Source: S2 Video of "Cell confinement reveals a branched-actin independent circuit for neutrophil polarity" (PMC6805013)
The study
The authors use CRISPR to knock out parts of the branched-actin machinery (the WAVE complex or the Arp2/3 complex) in HL-60 cells, a human leukaemia line differentiated with DMSO into neutrophil-like cells (dHL-60s), and study polarity and movement in different mechanical settings.

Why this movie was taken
It is part of the basic description of the knockout in the standard unconfined setting. The cells are WAVE-null: they lack HEM1, the blood-cell-specific subunit of the WAVE complex, and other subunits of the complex are lost with it. They sit on fibronectin-coated glass in uniform chemoattractant (10 nM fMLP), with no imposed gradient. S1 Video is the wild-type counterpart. Single panel, transmitted-light DIC: no fluorescent marker, and the grey shading is optical relief, not a protein signal. The printed clock is mm:ss, from 00:00 to 11:05, 134 frames (about 5 s apart, worked out from the clock). Scale bar 10 µm.

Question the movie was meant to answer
What shape do cells without the WAVE complex take in uniform chemoattractant, what protrusions do they make and where, and how do they move?

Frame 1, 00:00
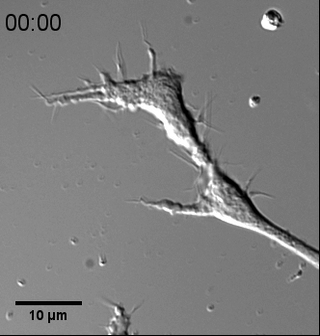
A neutrophil in uniform fMLP normally polarizes by itself. In wild-type cells, receptor signalling through Gi and Rac recruits the WAVE complex to one edge, where it activates Arp2/3 to build branched actin. That network pushes out a broad, thin lamellipodium, while RhoA and myosin II contract the rear. These dHL-60 cells lack HEM1 and so the WAVE complex. Arp2/3 itself remains and could still be activated by factors such as WASP, although in other work WASP did not make up for lost WAVE in building neutrophil lamellipodia (PMC8185649). The movie asks what shape and movement the remaining actin machinery supports on fibronectin.

At the start, two cell-sized bodies join at a narrow waist, so this is probably two cells in contact, though one drawn-out cell cannot be excluded without seeing nuclei. Each is at least 20-25 µm long, whereas neutrophils are usually 10-20 µm. Neither has one clear front: the upper cell tapers into an arm away from the contact, and the lower cell has a side branch and a long smooth stalk that leaves the field and is probably under tension between adhesions. Fine, straight spikes project from arm tips and flanks, probably filopodia-like bundles of unbranched actin made by formins or Ena/VASP. No broad ruffling sheet is evident. A neighbour at the field's edge is also spiky. One frame cannot show which arms are advancing.

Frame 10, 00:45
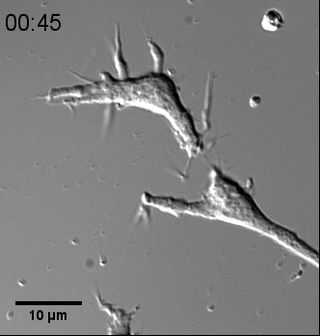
The two cells come apart at the waist. Fragmentation of a single cell is less likely but can't be excluded without seeing nuclei. The junction thins over the first 20 s and opens by about 00:30. By 00:45 only a fine strand spans a gap of 3-4 µm, probably a membrane tether or retraction fibre. The upper cell's end draws back while the lower cell's apex hardly moves, which suggests that actomyosin contraction in the upper cell broke the contact.

Meanwhile, both cells remodel their spikes without moving their bodies much. Fine filopodia-like processes on the upper cell give way to fewer, thicker tapered fingers, one reaching about 9 µm. Probably actin bundles merge and cytoplasm fills their bases. Several blur out of focus, so they rise off the glass rather than gripping it. The lower cell's side arm turns blunt without advancing. Neither cell makes a lamellipodium.

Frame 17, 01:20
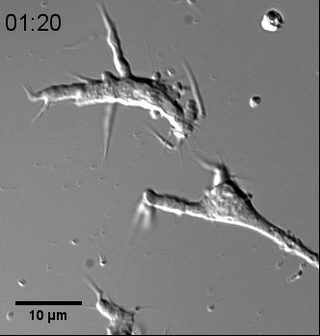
The upper cell is now pulling in its former contact end, which supports the idea that contraction there broke the junction. That end draws back about 3 µm in 35 s, roughly doubling the gap, and leaves fine strands, probably retraction fibres still stuck to fibronectin. From about 01:10, rounded bulges up to 2 µm wide crowd its outer flank. They are probably blebs, from myosin-driven pressure lifting membrane off the cortex, though some may be collapsed fingers: one finger shortens to a nub by 01:00.

The opposite arm advances a couple of micrometres as a narrow, spike-tipped taper, so a rough front-rear axis may be emerging without a lamellipodium. Fingers still grow elsewhere, one to about 11 µm, while another kinks and swings, so neither is clearly anchored or pulling the body.

The lower cell pushes a tapered finger from its apex into the gap from about 01:10. Its side arm stays put, and its stalk roughens, perhaps as tension eases.

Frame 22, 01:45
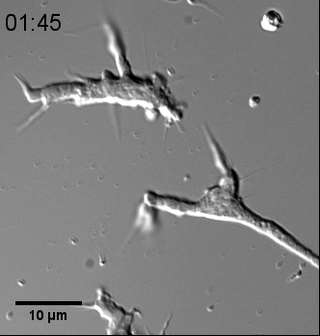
The upper cell keeps shortening from its former contact end, so that end now acts as a rear. It moves little until about 01:30, then pulls in 2-3 µm by 01:45, probably through myosin contraction as adhesions give way; fine strands trail behind. A hooked finger beside it collapses to a rounded knob within 5 s, so some of the "blebs" noted earlier are probably collapsed fingers. The opposite arm lengthens its spikes, one from about 4 to 6 µm, but its thick part barely advances: retraction outpaces protrusion.

The lower cell's apical finger doubles to about 8 µm. Its tip approaches the upper cell's end around 01:30, perhaps touching it, but as that end withdraws the finger swings upright without pulling its own body forward. Linear actin bundles could drive such growth without WAVE, though weak anchorage would transmit little traction. The lower cell's stalk smooths again, so its earlier roughening was transient. No lamellipodium appears.

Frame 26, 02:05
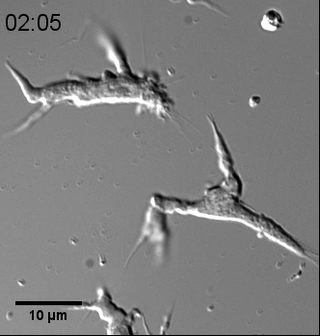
The lower cell is now letting go of its long tail. Until 01:55 the stalk crosses the field's edge at nearly full width. By 02:05 it tapers to an end about 2 µm inside, with fine strands running on, probably retraction fibres on fibronectin. Small bulges appear along the stalk from 01:55, probably blebs or slack membrane as myosin shortens it. So the earlier passing roughness may have been a first loss of tension, and this one comes with real retraction.

The same cell's side arm wrinkles and draws back about 1 µm, while the forked, partly raised process at its tip lengthens. The apical finger extends to about 10-11 µm and comes into focus, so it may be settling onto the glass. The body still does not follow it.

The upper cell's rear pulls in another 1-2 µm, and its large rounded bulge disappears. The two spikes at its opposite end grow by about 2 µm each, but the thick arm behind them stays put. Both cells still extend linear spikes without a lamellipodium.

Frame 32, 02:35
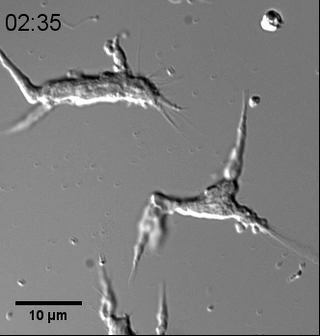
The lower cell collapses its tail but gains no forward movement. Its thick end draws back about 6 µm along the track, at roughly 16 µm/min until 02:15 and then at about 9 µm/min, so release is quickest just after the tail lets go. It leaves straight strands, probably retraction fibres on fibronectin. Rounded bulges of about 1 µm gather along the shortened stalk, as expected if myosin contraction raises pressure or slackens the membrane. The body and side-arm corner stay put, so the rear contracts with no advancing front to match. The apical finger grows only to about 13 µm. It swings some 30° away from the upper cell by 02:20, when its tip comes up to a stationary particle, so my suggestion that it was settling onto the glass was probably wrong.

The upper cell loses its raised finger, which turns beaded and crumples to about 5 µm by 02:35, probably as its actin core fails. Its withdrawing end smooths, then sprouts a new finger of about 4 µm from 02:25, which weakens its identity as a fixed rear. The neighbour at the field's edge also extends a long spike. No lamellipodium forms.

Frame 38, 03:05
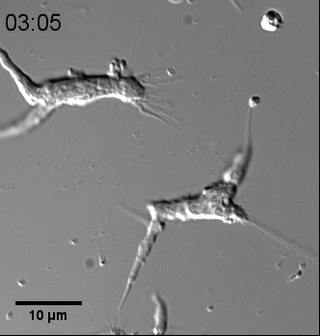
Both cells keep reworking narrow processes while contraction shortens the ends already in retreat. The lower cell draws its tail in another 3-4 µm, losing most of its bulges and leaving long strands behind. Its side arm thickens, perhaps receiving cytoplasm displaced from the tail, and the corner shifts about 2 µm. The raised fork there resolves into one straight finger whose tip advances about 4 µm, and a second, out-of-focus finger appears beside it by 03:05, about 5 µm long. These may mark the start of a new leading side, but no lamellipodium spreads between them.

The apical finger's end, already beside the stationary particle, bends onto it at 02:40-02:45 and probably sticks there: its distal part thins to a thread as the thick part drains toward the base. The body does not follow.

The upper cell withdraws 2-3 µm, and its newest finger thins into strands, restoring that end as the rear. Its opposite, out-of-focus arm extends past the field's edge. A neighbour's long spike buckles and collapses within 5 s, so such fingers fail in other cells too.

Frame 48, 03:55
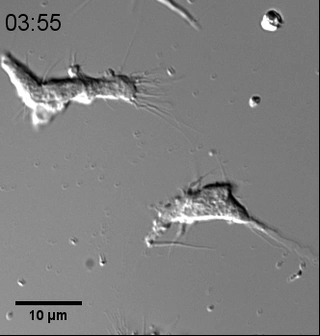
The lower cell now loses most of its large fingers, so my suggestion that the side arm was becoming a leading side looks wrong. Its apical finger lets go of the particle by 03:15 and sinks back into the body, leaving only fine strands. The long side finger is straight at first but kinks around 03:20. Its thick base crumples into beads, shrinking from about 14 to 4-5 µm, while its thin distal part stays straight and swings back beneath the cell. That pattern suggests the base's actin core fails or is drawn in by myosin while a stiff bundle survives beyond it. The body becomes compact and triangular, bristling with short new spikes, but hardly moves. Tail retreat ends at about 03:10 and reverses: by 03:55 the tail has thickened outward again by about 3 µm along its old strands.

The upper cell also shortens on the side I took as its front: the raised arm collapses to a stub, mostly from 03:20 to 03:40, and the other arm thickens and pulls inside the field. With its rear creeping in about 1 µm, contraction dominates at each of its ends. One neighbour withdraws a finger while another extends one about 4 µm in 25 s. No lamellipodium forms.

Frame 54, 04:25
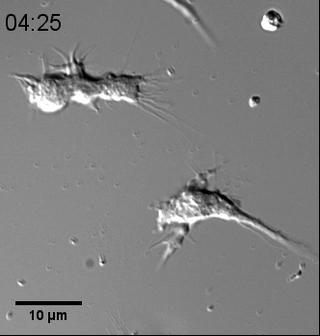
Both cells absorb one set of protrusions and build another elsewhere, so neither keeps a stable front or rear. The upper cell pulls in its remaining thick arm, about 6-7 µm long, mostly between 04:00 and 04:15, and its end rounds up. Its opposite end barely moves, so contraction now acts mainly on the side I once took as the front. Meanwhile a small knob on its flank sprouts a tuft of 2-4 µm spikes, perhaps because actin assembly persists in a collapsed finger.

The lower cell draws in its apical corner by 04:05 and loses its swung-back finger, then the beaded arm that carried it. A new branched process, tipped with spikes, grows about 6 µm from its underside. Its tail goes on thickening along the old strands by another 2-3 µm, so tail withdrawal was partly reversible; probably cytoplasm squeezed from the contracting body refills it. A neighbour's finger lengthens by 3-4 µm. Spikes renew within seconds, but no lamellipodium forms and neither body travels far.

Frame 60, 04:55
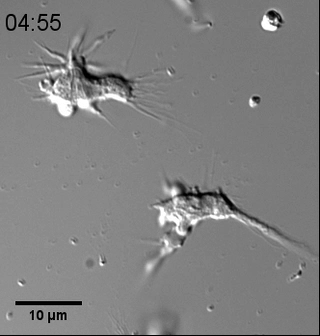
The upper cell contracts from both ends while its spikes lengthen, so protrusion and contraction run together without adding up to movement. Its body shortens from about 17 to 14 µm, the end bearing the old strands drawing in 1-2 µm and the opposite end rather more. A rounded knob about 2 µm wide stands out on its flank by 04:40, perhaps a bleb raised by that contraction. Meanwhile the tuft fans out into fingers of 6-8 µm, and a flank spike grows from about 1.5 to 5 µm, consistent with linear actin assembly that needs no WAVE. One rear strand swells and thickens from 04:50, so cytoplasm or new actin can probably re-enter a retraction fibre.

The lower cell folds its apical branch away by 04:40, then raises an out-of-focus bulge beside it. Its underside process lengthens slightly and lifts its tip off the glass, where it can pull little; the tail holds. A neighbour's long finger kinks from 04:45 and buckles. No lamellipodium forms.

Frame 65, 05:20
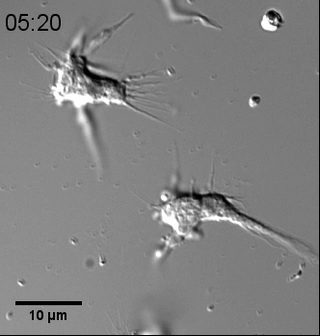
The upper cell throws out a new large finger while it absorbs others, so protrusion switches site without producing travel. A 3-4 µm spike on its flank lifts out of focus by 05:05, and a thick finger then appears there, reaching about 10 µm by 05:20. The rounded knob shifts toward its base and merges into it, so the knob may have supplied cytoplasm and membrane. Because the finger is off the glass, part of the apparent growth may be tilting. The tuft's upper finger lengthens from about 6 to 9 µm, but the spikes on the outer end shorten or vanish as that end draws in about 2 µm.

The lower cell's raised bulge gives rise to an upright finger, so it was probably the base of a protrusion. Its underside process lengthens, swings outward at 05:15, then crumples within 5 s, probably as its actin core fails. The body rounds while the tail holds. A neighbour's finger stays sharply kinked yet pushes its tip forward about 2 µm. No lamellipodium forms.

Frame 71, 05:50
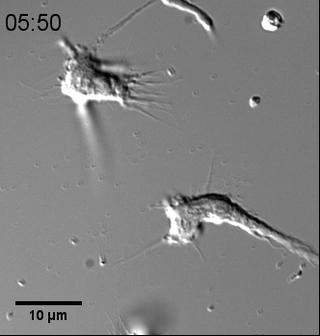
The upper cell's tuft finger now spans from the cell to its neighbour, but the body hardly follows. Its tip reaches the field's edge beside the neighbour around 05:40, then its thick, beaded part drains to a thin strand. Contact with the neighbour is possible but hidden. The thicker outer-end spikes vanish by 05:35, leaving faint filaments, as that end draws in 1-2 µm. The tuft's second finger, raised and blurred until now, shortens, then tilts outward into focus as a stub by 05:45-05:50. The large flank finger blurs further along its length, so it is probably tilting off the glass. The old rear holds still.

The lower cell absorbs its crumpled underside process by 05:40 and loses its upright finger. Its rounded body shrinks while the tail thickens outward by about 3 µm, mostly after 05:30, and the visible body's centre moves about 2 µm the same way, so cytoplasm is probably shifting tailward. A strand about 8 µm long appears from its lower corner within 10 s, perhaps by swinging into focus as well as growing. The neighbour's finger loses its kink and thickens, so buckling is not always terminal. No lamellipodium forms.

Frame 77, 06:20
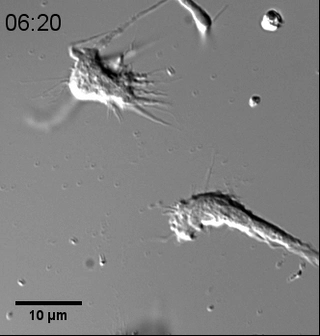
The upper cell's large finger proves not to be anchored: it stays fairly straight until 06:10, swings roughly 40-50° within 5 s, then bends into a hook by 06:20 while still out of focus. A stiff actin core has probably weakened or buckled, and with no grip on fibronectin the finger pulls nothing. The stubby finger at the outer end shrinks to a knob, then sends out a thin process by 06:15 that folds over toward the strand reaching the neighbour. Collapsed fingers can thus seed new ones. Short spikes of about 2 µm sprout on the cell's underside, and its outer end draws in about 1 µm.

The lower cell's long corner strand is mostly gone by 06:05, after a brief bulge, probably a bleb, on the adjoining edge. That end then wrinkles and retreats 1-2 µm as the tail base thickens, supporting a tailward shift of cytoplasm. The neighbour straightens its finger and grows a 3-4 µm spike. No lamellipodium forms.

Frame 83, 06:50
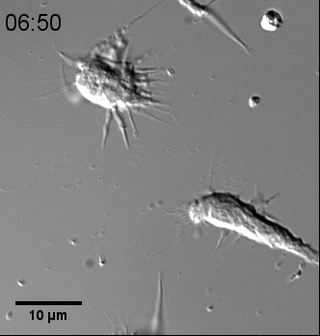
The lower cell moves toward its old tail while building new spikes behind the shrinking end. That end's wrinkled lobe folds in, mostly by 06:35, and the end retreats about 3 µm to a small knob fringed with fine filaments. The tail-side body broadens and fills the old tail track to the field's edge, and the visible body's centre shifts about 3 µm that way, so contraction is probably still pushing cytoplasm tailward; any leading edge now lies out of view. From 06:35-06:40 a spike of about 4 µm and a smaller branched tuft emerge from opposite flanks, so protrusion is not confined to one pole.

The upper cell's hooked finger collapses within 5 s to a blurred remnant, as expected of a failed actin core. Its underside spikes instead lengthen steadily from about 2 to 6 µm, roughly 8-9 µm/min, yet the body does not follow them. The base of the strand toward the neighbour swells into a beaded cone from 06:40, so cytoplasm is probably re-entering it. Two neighbours show fingers of about 9 µm; both come into focus, so tilting may add to growth. No lamellipodium forms in view.

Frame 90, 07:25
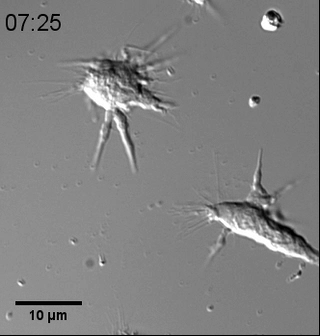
The lower cell keeps moving tailward as its blunt end contracts, while fingers on its flanks point sideways and do not lead it. The knobbed end draws in another 2-3 µm, mostly by 07:15, and sharpens to a point; the visible body's centre shifts about 2 µm more, roughly 9-10 µm along the old tail since 05:20. The fine filaments at the blunt end lengthen while their tips stay roughly fixed, so they are probably retraction fibres stuck to fibronectin rather than new protrusions. The flank tuft gathers a thick base and sends a spike from about 3 to 8 µm; the opposite spike lengthens, then kinks and blurs.

The upper cell's underside spikes thicken and reach about 9 µm, at roughly 5-6 µm/min, slower than before. The beaded cone collapses by 07:10, so its refilling was brief. An upright finger of 6-7 µm grows beside it, then buckles within 5 s after 07:20, probably as its actin core fails. The old rear thickens into a taper, so it is no longer simply withdrawing. Both neighbours' fingers swing or kink and are lost from view. No lamellipodium forms in view.

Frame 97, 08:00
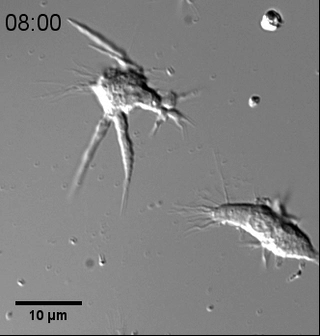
The upper cell reinvests in linear protrusions on three sides at once, yet its body creeps only 1-2 µm. Its two underside fingers lengthen from about 9-10 to 13 and 15 µm; the longer gains about 10 µm/min, so the slowdown I noted was temporary. By 08:00 that finger bends and its end thins, so its actin core is probably giving way. A thick, raised finger on the opposite flank swings about 90° between 07:40 and 07:55 and comes into focus about 11 µm long, a lever with no firm grip on fibronectin. The old rear splits into several spiked branches from 07:40, so it has switched to protruding, while the outer end loses its long taper and draws in 1-2 µm.

The lower cell collapses both flank fingers and sprouts 2-3 µm spikes on its underside. Its blunt end pauses, but a fine strand's base shifts 1-2 µm tailward while its tip stays fixed, supporting attached retraction fibres and continued tailward contraction. No lamellipodium forms.

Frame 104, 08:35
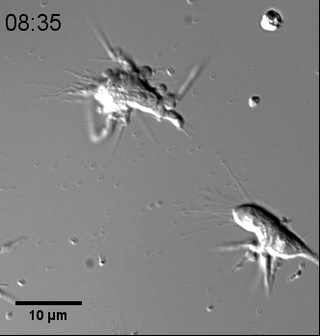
The upper cell's three large fingers now fail almost together, so the burst of linear protrusion leaves no displacement. The in-focus underside finger thins, then crumples within 5 s to about 6 µm by 08:10, as a smooth bulge about 2.5 µm wide swells beside its base. That speed and roundness suggest a true bleb, perhaps inflated by cytoplasm returning from the finger; it is gone by 08:20. The second underside finger stays straight until 08:10, then bends and curls into a hook off the glass that persists, while the opposite finger kinks and shortens. By 08:35 several 1-2 µm blebs dot the outer flank, as expected if myosin contraction meets a weakened cortex. The old rear's branches merge into one taper, though a raised straight finger grows there.

The lower cell resumes tailward contraction: its blunt end smooths and retreats about 3 µm, paying out retraction fibres whose tips barely move. Its underside spikes lengthen from 2-3 to 6-7 µm, sideways to that retraction. No lamellipodium forms.

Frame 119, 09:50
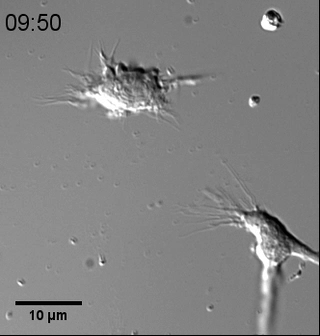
The lower cell puts its protrusive effort into one finger, yet its body hardly moves. Its underside spikes gather into a thick process that grows from about 7 to 10 µm by 09:10, then passes the field's edge. It is about 2 µm wide and raised off the glass, so linear bundles probably coalesce and cytoplasm fills them. A beaded side finger reaches about 9 µm by 09:00 but collapses to a nub by 09:15. The blunt end draws in about 2 µm by 08:50, then stalls as its strand bases thicken. The body turns triangular between strands, tail and finger, probably held by opposing tension. One strand kinks with its tip fixed and straightens by 09:40, so tension fluctuates.

The upper cell's hooked finger unbends by 08:50-09:00 before shrinking away by about 09:25, so bending did not mean its core had failed. The old rear's taper crumples and retracts 2-3 µm, then a new 8-9 µm finger rises beside it. No lamellipodium forms.

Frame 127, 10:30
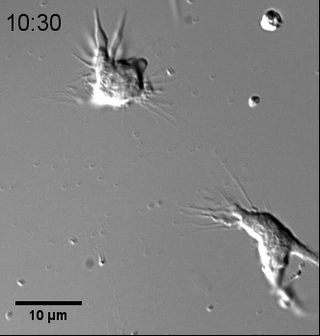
The lower cell's big finger fails as cytoplasm spreads into its base, so the cell changes shape rather than travelling. The raised finger bends around 10:05 and straightens by 10:15. It then narrows and beads by 10:25, and by 10:30 has crumpled and shortened to a bent end inside the field, probably as its actin core fails. Granular cytoplasm meanwhile moves about 3-4 µm into the base. The blunt end creeps forward about 1 µm as a strand base thickens, so tailward contraction has eased. A flank spike lasts only about 10 s.

The upper cell shifts protrusion to its outer flank: two tapered fingers lengthen by roughly 4-5 µm there. The old rear's finger kinks by 10:10 and is gone by 10:25, and that end draws in about 3 µm, leaving fine strands. A rounded bulge about 2 µm wide appears by 10:30, probably a bleb raised by contraction. The body shifts perhaps 2 µm toward the growing fingers, but contraction alone could explain this. No lamellipodium forms.

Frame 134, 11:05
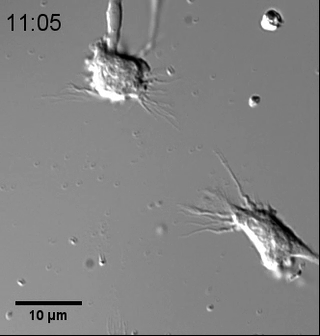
The lower cell swallows its failed finger and ends with a spindle-shaped body that has not moved on in this interval. The finger curves at 10:35 and collapses into bulges within 5 s, too fast for gradual tip disassembly, so contraction or core failure probably reels it in. The blunt end holds. One strand there thickens at its base and kinks by 11:05, perhaps as tension eases and cytoplasm re-enters.

The upper cell's two fingers part ways: one bends at 10:50, swings sideways and collapses to a knob by 11:05, while the other thickens to about 2 µm and passes the field's edge. The body hardly follows. The rounded bulge sinks by 10:50, as a bleb would, and small blebs or finger remnants roughen the outer flank. A neighbour's finger advances and bends at its tip beside the cell, perhaps touching it.

Over 11 min, these WAVE-null cells build and lose spiky, finger-like protrusions at shifting sites. Contraction is strong and no lamellipodium forms. The bodies do shift by several micrometres at a time, most clearly the lower cell along its old tail, but neither follows its fingers or keeps one direction throughout.

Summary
In wild-type neutrophils, chemoattractant signalling activates the WAVE complex, and Arp2/3 then builds a lamellipodium while myosin contracts the rear. These WAVE-null cells keep apparently strong contraction but build narrow protrusions instead. Two elongated cells, initially joined (one cell fragmenting is less likely), separate by 00:45. The lower cell withdraws its tail by about 10 µm from 02:05 to 03:05, then refills it in two steps (03:10-04:25 and 05:30-06:50). The upper cell shortens into a compact body by 04:55. Both repeatedly extend filopodia-like spikes and thicker fingers, probably from unbranched actin bundles. Some lengthen at 8-10 µm/min (06:20-06:50, 07:25-08:00), but many rise off the glass, swing, bend and collapse, some within 5 s. From about 05:20 to 08:00 the lower cell's visible body moves about 10 µm along its old tail, at 3-4 µm/min, as its blunt end withdraws and leaves retraction fibres. After 09:00 that end spreads back by 1-2 µm.

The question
The shape and protrusions are answered clearly for these cells. They are elongated or compact, bristling with thin spikes and long tapered fingers at ends and flanks, with occasional probable blebs; no lamellipodium appears in view (00:00, 02:35, 05:20, 07:25, 11:05). Sites shift, so no stable protruding front forms. This agrees with other work in which WAVE-null neutrophils made spiky protrusions, whereas ARP2-null ones still made sheets (PMC8185649). Movement is answered only partly. Bodies rarely follow their fingers. The upper cell's centre shifts about 10 µm as it shortens, some 9 µm back toward its old rear between 03:45 and 08:00, then several micrometres toward its outer flank by 10:45. The lower cell makes one sustained tailward move. In the wild-type movie, cells spread broad thin sheets, and one covers about 20 µm in under 4 min. With two main cells, contacts and cropped ends, average speed and persistence cannot be compared. DIC cannot identify the actin or show myosin.

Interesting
1. Fingers bend, bead and crumple, some within 5 s (08:05-08:10, 10:35-10:40), yet one bent finger straightens (by 08:50-09:00). Actin cores may buckle reversibly before failing, or myosin may reel them in. In filopodia of other cells, twist building up in the actin core also causes sweeping and buckling (PMC8960877). Collapse is certain; its cause is not. Live F-actin and myosin imaging with formin or myosin inhibition would help, as would Arp2/3 inhibition to test for residual branching.

2. The lower cell withdraws its tail, reverses within seconds (about 03:10), and the body later moves that way (05:20-08:00). While its end is in view, the tail advances as a tapering column along old strands, not as a sheet. Old adhesions may guide a reversal of polarity, with contraction at the blunt end pushing cytoplasm tailward. Confidence is moderate, because the far end is hidden after about 06:50. A wider field, with adhesion, RhoA and myosin reporters, or patterned fibronectin, could test this.

3. The upper cell grows three large fingers together by 08:00, and all crumple, curl or shorten by 08:35, though the curled one lasts until about 09:25. A cell-wide contractile pulse or shared actin pool could synchronize them, but this is one episode and could be chance. Many cells' finger lengths could be cross-correlated with myosin or Rho activity.

